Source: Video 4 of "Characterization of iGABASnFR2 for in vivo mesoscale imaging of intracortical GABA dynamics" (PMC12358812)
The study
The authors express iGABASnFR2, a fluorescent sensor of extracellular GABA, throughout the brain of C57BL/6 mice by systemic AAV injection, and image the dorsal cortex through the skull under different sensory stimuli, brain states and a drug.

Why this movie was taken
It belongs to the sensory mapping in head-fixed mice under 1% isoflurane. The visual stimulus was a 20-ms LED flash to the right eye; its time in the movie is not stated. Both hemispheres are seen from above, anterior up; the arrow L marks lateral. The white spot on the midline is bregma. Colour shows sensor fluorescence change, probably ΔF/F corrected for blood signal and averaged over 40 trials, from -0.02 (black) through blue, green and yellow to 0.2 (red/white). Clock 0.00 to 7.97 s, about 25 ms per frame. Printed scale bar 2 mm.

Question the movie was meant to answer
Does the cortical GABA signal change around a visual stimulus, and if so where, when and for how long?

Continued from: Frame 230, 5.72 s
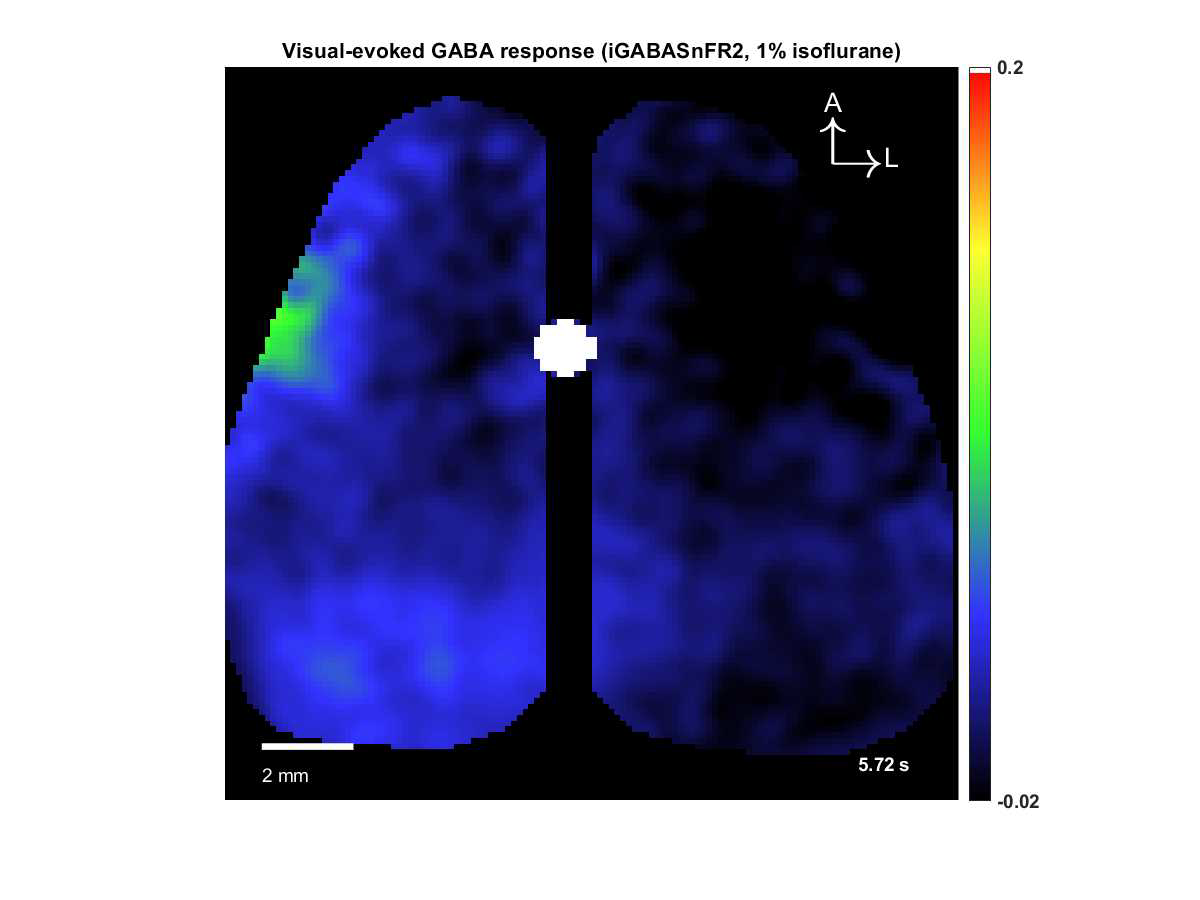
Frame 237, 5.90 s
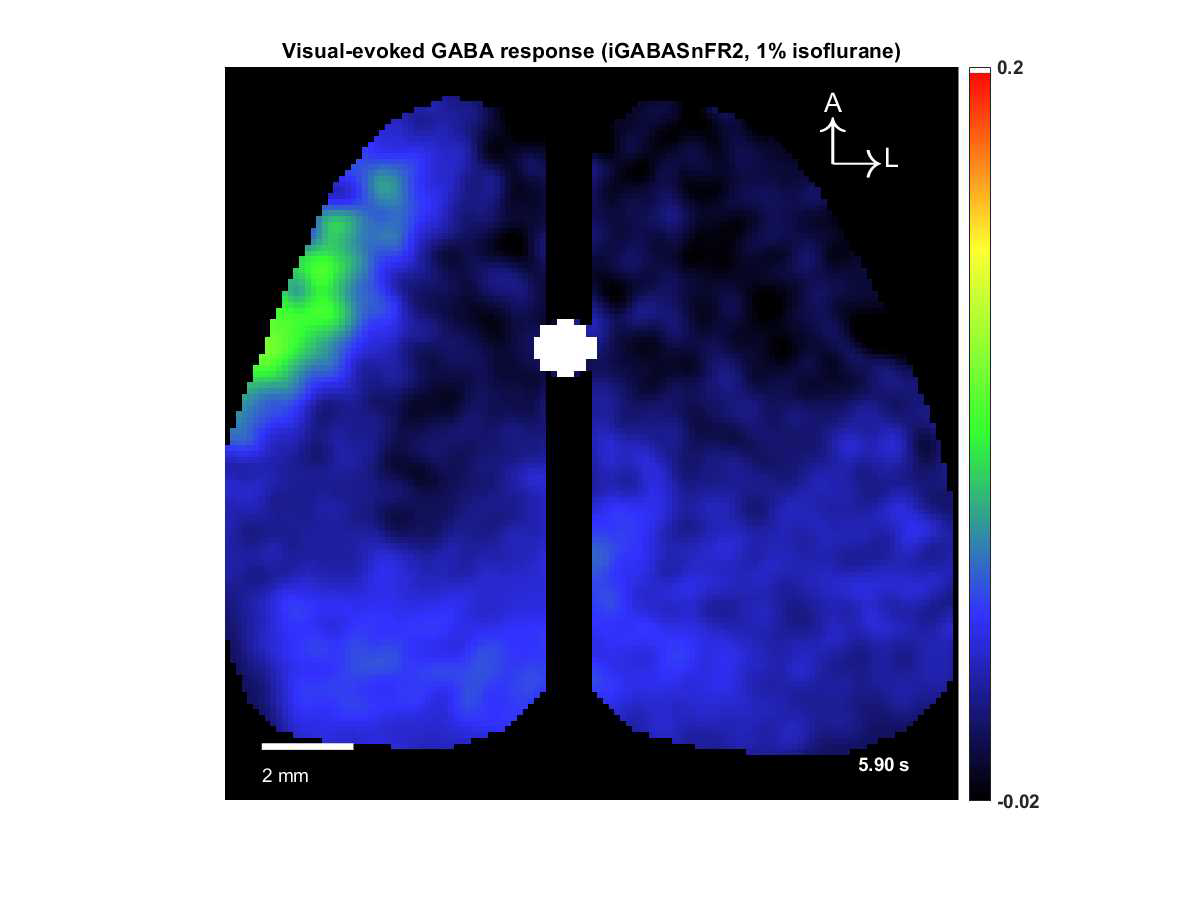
Visual cortex in the dominant hemisphere climbs out of its undershoot from the medial side as a new posterior rise in GABA arrives. It lifts only slightly until about 5.80 s. By 5.90 s its medial part and the adjacent, probably retrosplenial, cortex reach about 0.03, with up to 0.04-0.05 beside the midline, whereas the lateral core has only reached about 0.01. The opposite visual cortex holds near 0.04, so the two sides are not yet level. Because the rise is fast and strongest beside the midline, interneurons recruited in a shared network state probably add to a deficit that is easing but still depresses the core. The evoked response and its aftermath have now lasted almost 3 s.

Dominant-side somatomotor cortex also moves back toward baseline but stays slightly below it, as release begins to catch up with GAT uptake. The opposite medial frontal and parietal cortex stays near zero instead, so this rise is mainly posterior and the hemispheres are only partly coupled.

The opposite anterolateral signal reaches about 0.11-0.12 and spreads forward and inward over lateral frontal and somatomotor cortex. This growth makes local GABA release more plausible than a narrow edge error, but its one-sidedness keeps vascular or motion residue possible.

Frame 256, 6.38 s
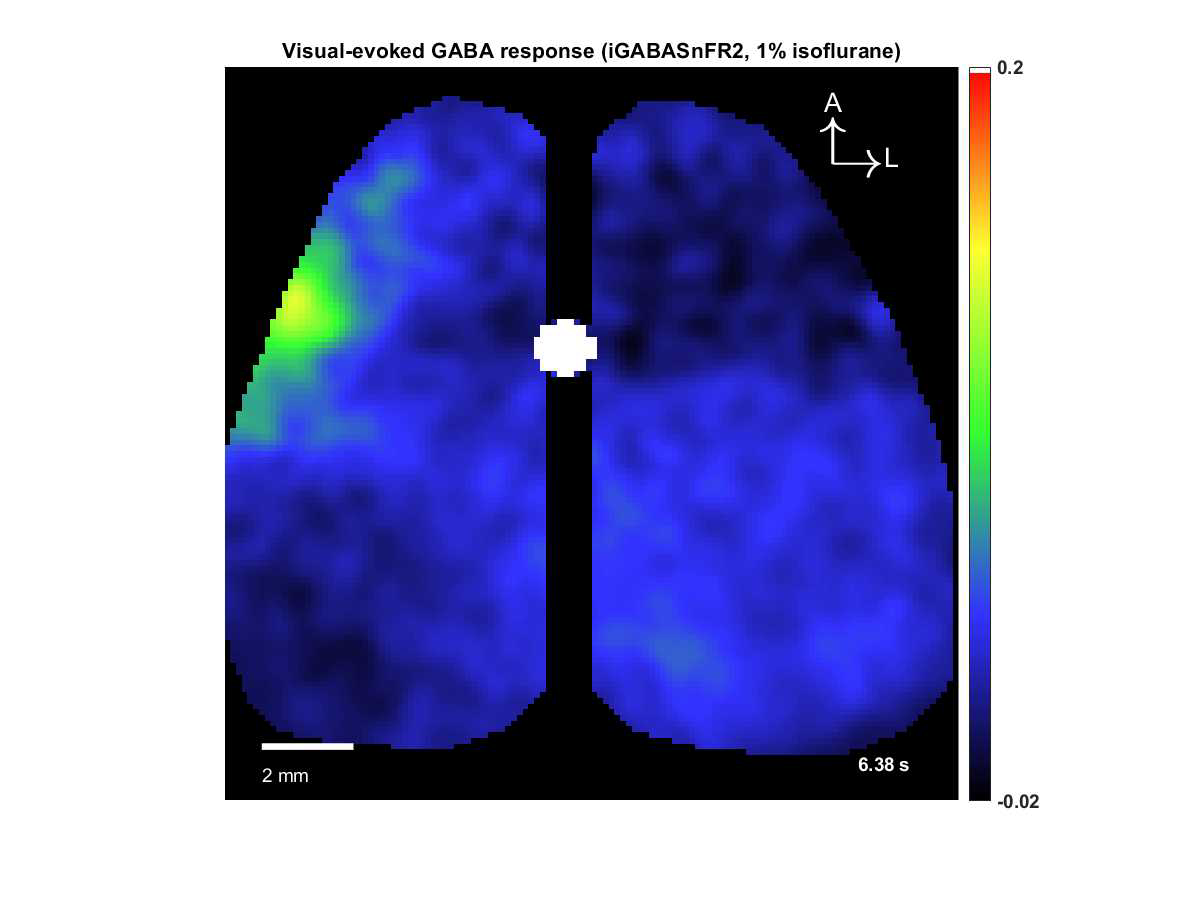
Visual cortex in the dominant hemisphere loses the last of its relative deficit and now carries more GABA signal than its counterpart. Its core eases slightly near 6.10 s, draws level with the opposite side by about 6.15 s, then reaches about 0.03 by 6.38 s, with about 0.04 in medial visual and probably retrosplenial cortex. The opposite visual cortex meanwhile sinks from about 0.04 to near zero or just below. The recovered cortex probably follows ongoing network states again, with interneuron release differing between hemispheres while GAT uptake continues.

Dominant-side frontal and somatomotor cortex passes through a brief rise, from near -0.01 to about 0.03 at 6.22 s, then falls again by 6.38 s. The opposite anterolateral signal peaks at about 0.15 and spreads furthest inward at much the same time, before shrinking to about 0.13. This shared timing suggests a bilateral frontal up state adding to a slower, one-sided elevation. That elevation has lasted about 1 s, longer than the other frontal surges, so vascular or motion residue remains possible beneath any real GABA release.

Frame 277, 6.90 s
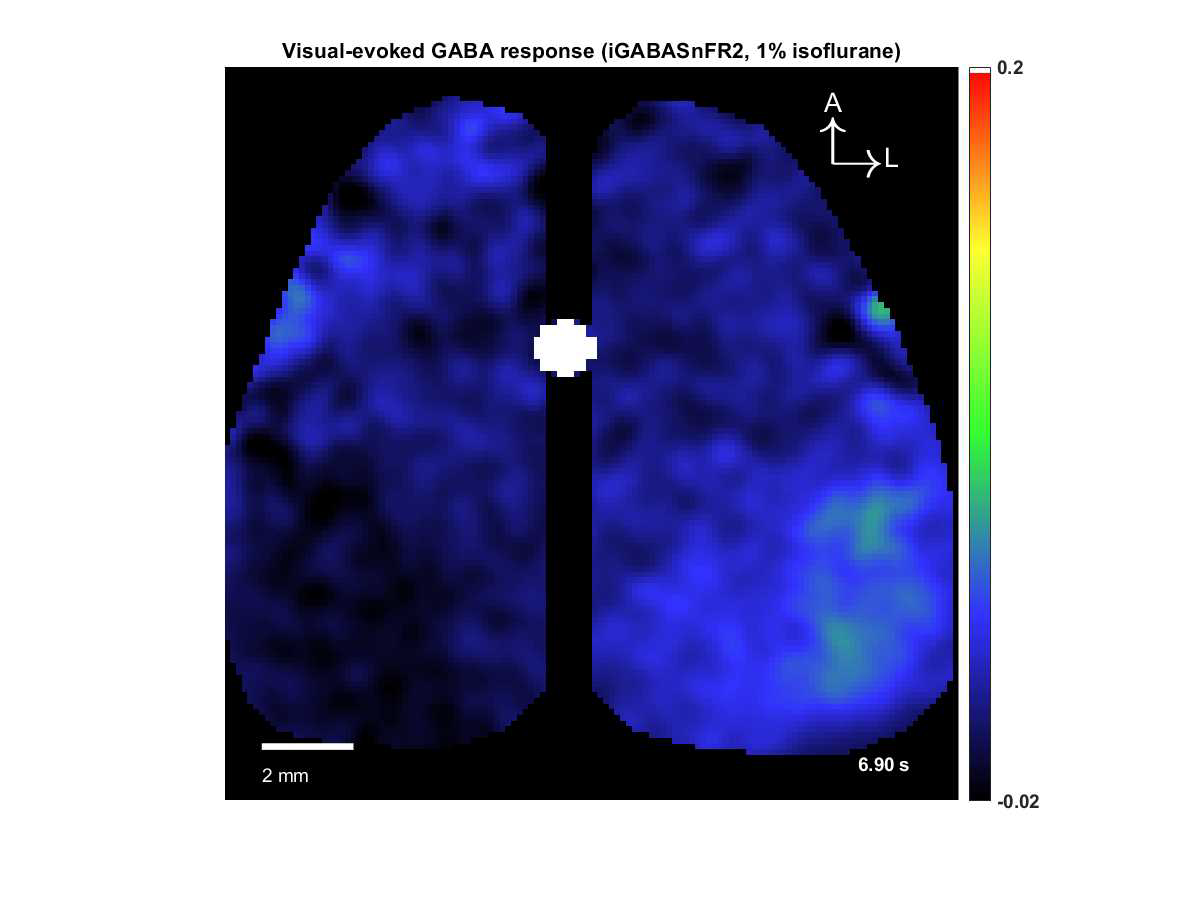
Visual cortex in the dominant hemisphere goes through a broad late surge of extracellular GABA, which lingers longest posterolaterally. The rise starts posteromedially by 6.45-6.55 s and fills visual, parietal and probably retrosplenial cortex. All of these areas peak together near 6.65 s, at about 0.05-0.08. The medial part then fades first, leaving about 0.05-0.06 in posterolateral cortex by 6.90 s. A spontaneous or rebound up state that engages the region almost at once, with interneuron release or GABA persisting longer laterally, would fit. This surge is slower, weaker and more diffuse than the flash response and lacks its focal core, so it does not look like a second evoked pulse. Its turnover within about 0.4 s also argues against blood volume as the main source.

The opposite visual cortex joins only weakly, near the midline at 6.65 s, then sinks toward the display floor, so callosal coupling appears limited here.

The opposite anterolateral signal falls to about 0.04-0.05, ending its long elevation. A small spot at the matching dominant-side margin, beside a dark streak, keeps edge or vascular residue plausible at both sites.

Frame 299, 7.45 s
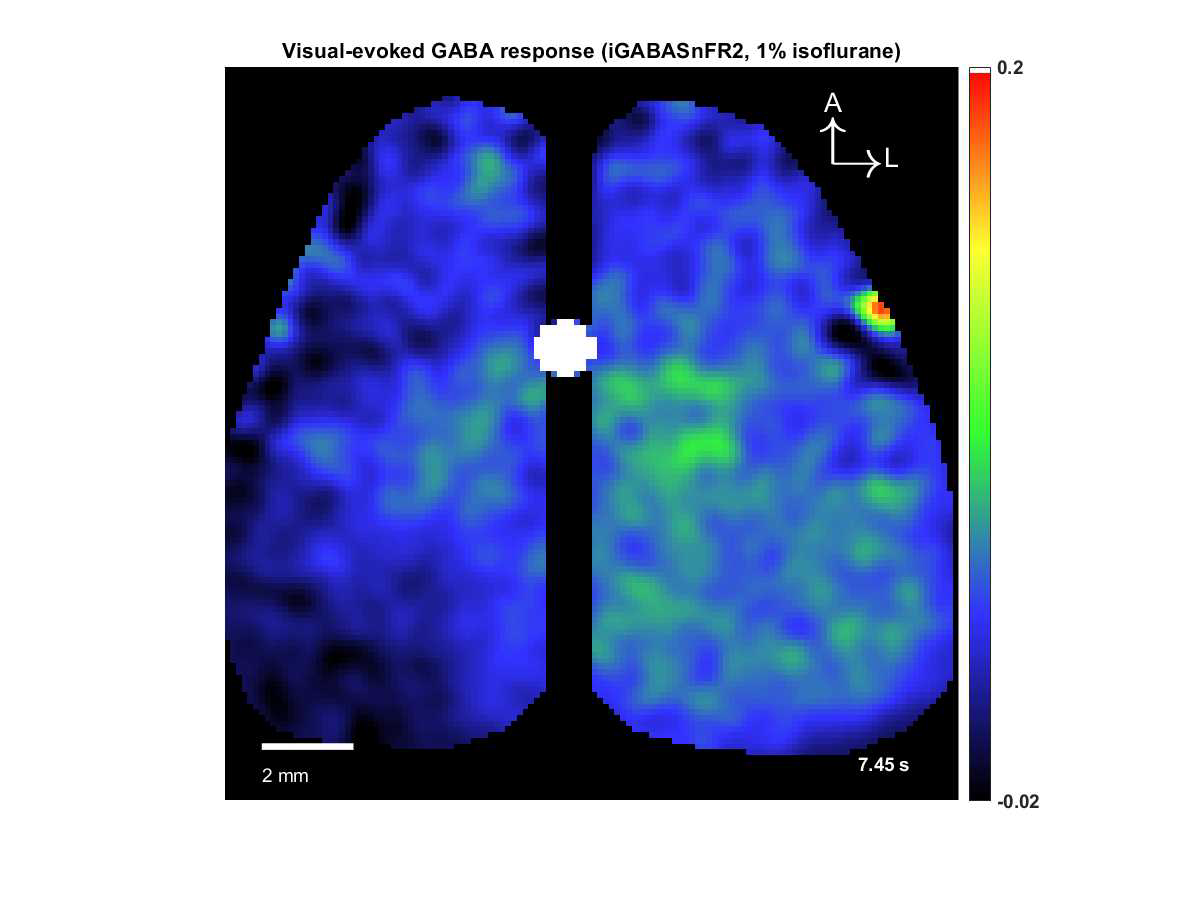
The medial cortex of both hemispheres passes from an uneven low state into one of the strongest GABA surges outside the flash response. By 7.00-7.08 s, parietal, somatosensory and visual cortex of the opposite hemisphere sinks to the display floor while its frontal cortex stays slightly raised; dominant-side posterolateral cortex holds about 0.06, then weakens. Opposite parietal cortex recovers from 7.17 s. Dominant-side medial parietal and somatosensory cortex builds slowly to about 0.05 by 7.35 s, then jumps to about 0.09 by 7.45 s, with 0.05-0.06 at the mirror site and across dominant-side visual cortex.

This down-then-up sequence probably reflects interneurons recruited together as an up state begins, outpacing GAT uptake. Its site and size resemble the surge near 1 s, before the flash, so spontaneous activity suffices, though a late rebound is possible. The hemispheres' coupling evidently varies with network state.

The dominant-side marginal spot reaches nearly 0.2 beside its dark streak, a pairing that favours vessel or motion residue.

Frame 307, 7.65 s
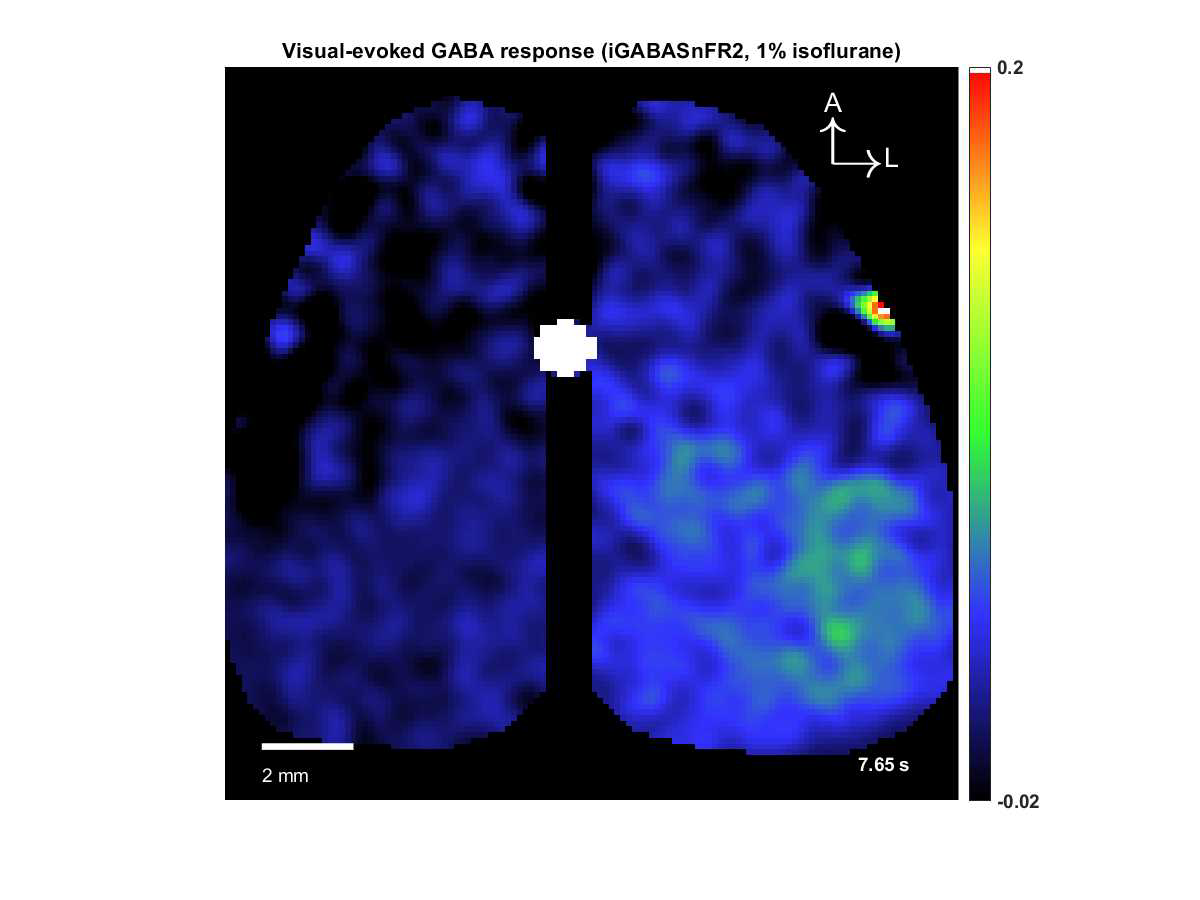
The medial GABA surge peaks across the whole dominant hemisphere at once, then collapses, most slowly in posterolateral cortex. Medial parietal and somatosensory cortex there reaches about 0.09-0.10 near 7.50 s, and posterolateral, probably lateral visual and adjoining, cortex peaks at about 0.08 within the same 25-50 ms. The medial part then falls further, to about 0.05 by 7.65 s, while about 0.06-0.07 remains posterolaterally. The band left there therefore reflects slower decay more than a wave travelling outward. The late surge near 6.7 s also lingered there, so posterolateral interneurons may stay active longer in this late period, or GABA may clear more slowly. Near-simultaneous peaks over such distances require a shared network drive, not GABA diffusion.

The opposite hemisphere peaks at the same time at about 0.05-0.07, then falls to near zero posteriorly and to the display floor in parts of somatomotor cortex. Most of its drop comes between 7.52 and 7.63 s, as dominant-side frontal cortex also dims. A shared down state with little release would fit, but this is quick for GABA clearance, so breathing or pulsation could add to so broad a drop.

The dominant-side marginal spot stays near or above 0.2 throughout, independent of this cycle, which strengthens its reading as residue.

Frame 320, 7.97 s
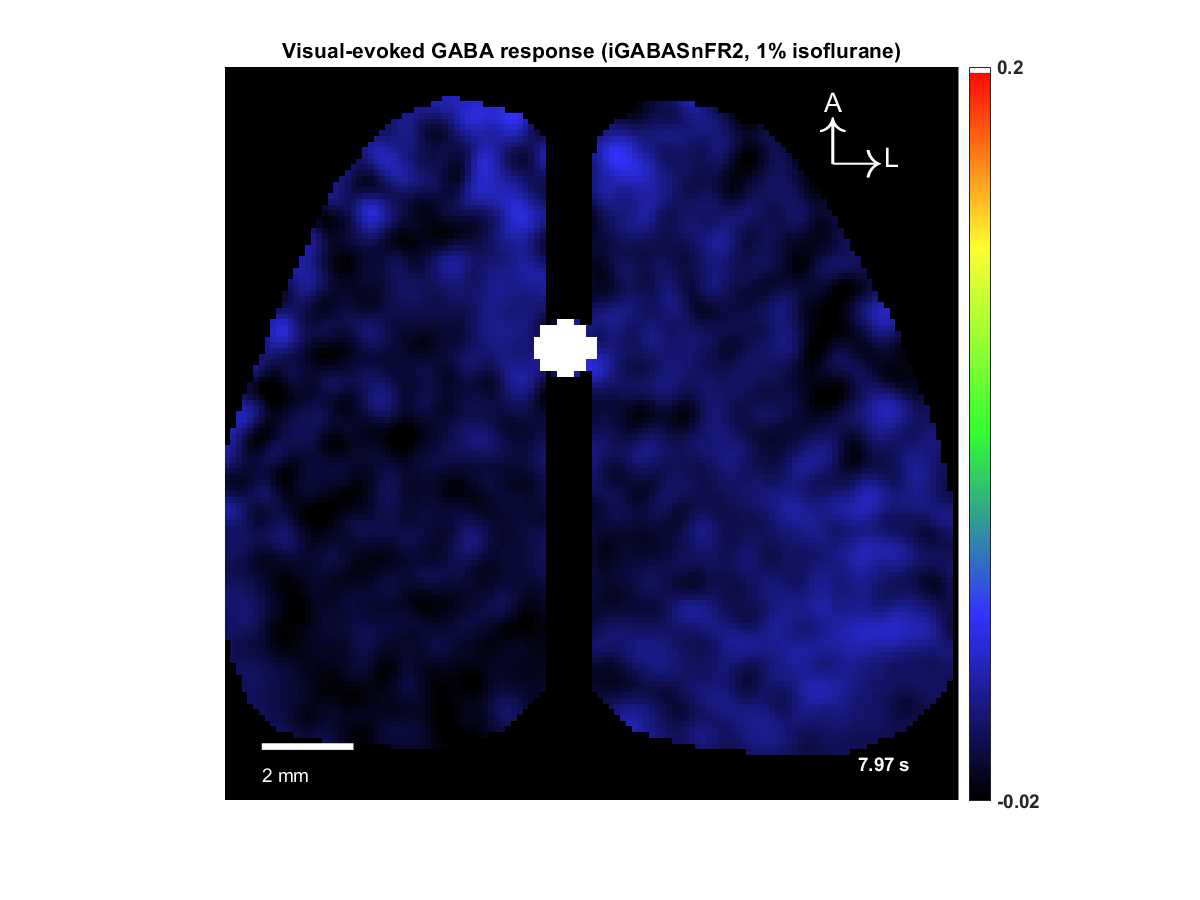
Visual cortex on the dominant side loses the last of its late GABA surge, probably because interneuron release falls below GAT uptake as the up state ends. Its posterolateral band drops from about 0.06-0.08 to about 0.04 by 7.80 s, leaving one small focus, while dominant-side frontal and opposite somatomotor cortex sink to the display floor. A modest bilateral rebound follows by 7.88 s, with dominant-side medial parietal cortex near 0.05-0.06, and eases by 7.92 s. The focus brightens and dims with it.

By 7.97 s both hemispheres lie near zero, and even the stubborn marginal spot has gone. Clearance is unlikely to erase unrelated signals everywhere within about 50 ms, so end-of-record filtering probably contributes. The calm at 0.00 s may be the matching start effect, not the resting state I first described.

The strong, focal visual GABA pulse from about 3.05 s, lasting just under 1 s, remains the only clear flash response.

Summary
Sensory input excites cortical interneurons, which release GABA; diffusion and slower GAT uptake then clear it, and iGABASnFR2 reports the balance outside cells. Before about 3 s, mostly bilateral GABA surges of 0.05-0.10 crossed parietal, somatomotor and retrosplenial cortex, probably isoflurane up states. From about 3.05 s, visual cortex produced a fast pulse, starting in both hemispheres within one frame. One side dominated: its probable primary visual core passed 0.2 by 3.15 s, fell after about 3.20 s, paused near 0.17 until 3.40 s and was near 0.05 at 3.83 s. Medial visual and retrosplenial cortex rose 25-75 ms later but collapsed earlier.

By 3.98 s the dominant visual cortex was below baseline, and some 80-90% of the imaged cortex stayed at the display floor until about 4.7 s. The core recovered last, crossing zero near 5.8 s and matching the other side by about 6.15 s. Reduced tonic release or incompletely corrected blood absorption could explain this undershoot. Late surges near 6.65 and 7.5 s resembled spontaneous activity more than a second response. The calm at 0.00 and 7.97 s may partly reflect filtering at the ends of the record.

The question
Partly answered. A strong GABA signal rises in visual cortex at 3.05-3.10 s, peaks around 3.15-3.20 s and ends by about 3.98 s, so it lasts just under 1 s. It is focal in one hemisphere's probable primary and higher visual areas, with a weaker, briefer counterpart opposite. The frame at 2.67 s shows no such focus beforehand; 3.83 s shows its remnant.

The flash time is not given, but the study's whisker and limb recordings also begin their pulses at 3.00-3.08 s, each in its own sensory area, which supports a stimulus near 3.00 s. Latency remains uncertain because changes faster than about 5 Hz are smoothed away. Right dominance contradicts crossed input from the right eye unless the image is mirrored. The later undershoot cannot be assigned to GABA, and the display limits hide both extremes.

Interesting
1. The visual core outlasts the medial response: between 3.33 and 3.52 s the core loses just over a quarter, medial visual cortex about four fifths. Interneurons may keep firing locally, or clearance may be overloaded; the core's 80-20% decay of about 0.4 s falls within the 0.3-0.9 s measured in cortical slices, where larger loads persist longer (PMC13735383). The medial collapse is faster than that, so another decrease may be superimposed. Confidence is moderate to high for the difference, low for its cause. Interneuron calcium imaging and GAT-1 block would help separate these.

2. The undershoot begins almost everywhere but lasts longest over strongly activated cortex, still present at 5.35 s. Early breadth suits a down state; late confinement suits blood absorption or local loss of tonic release. Confidence is moderate that it follows the response, low that it is GABA. A GABA-insensitive sensor with haemoglobin imaging would test this.

3. A bilateral rise follows the undershoot, from about 5.35 s. Here it is no larger than the surges before the flash, but the whisker and hindlimb recordings show a rise at the same delay that exceeds their earlier fluctuations. It may be a post-stimulus rebound of cortical inhibition, or over-corrected blood signal. Confidence is low to moderate. Single trials, no-flash trials and electrophysiology would test it.

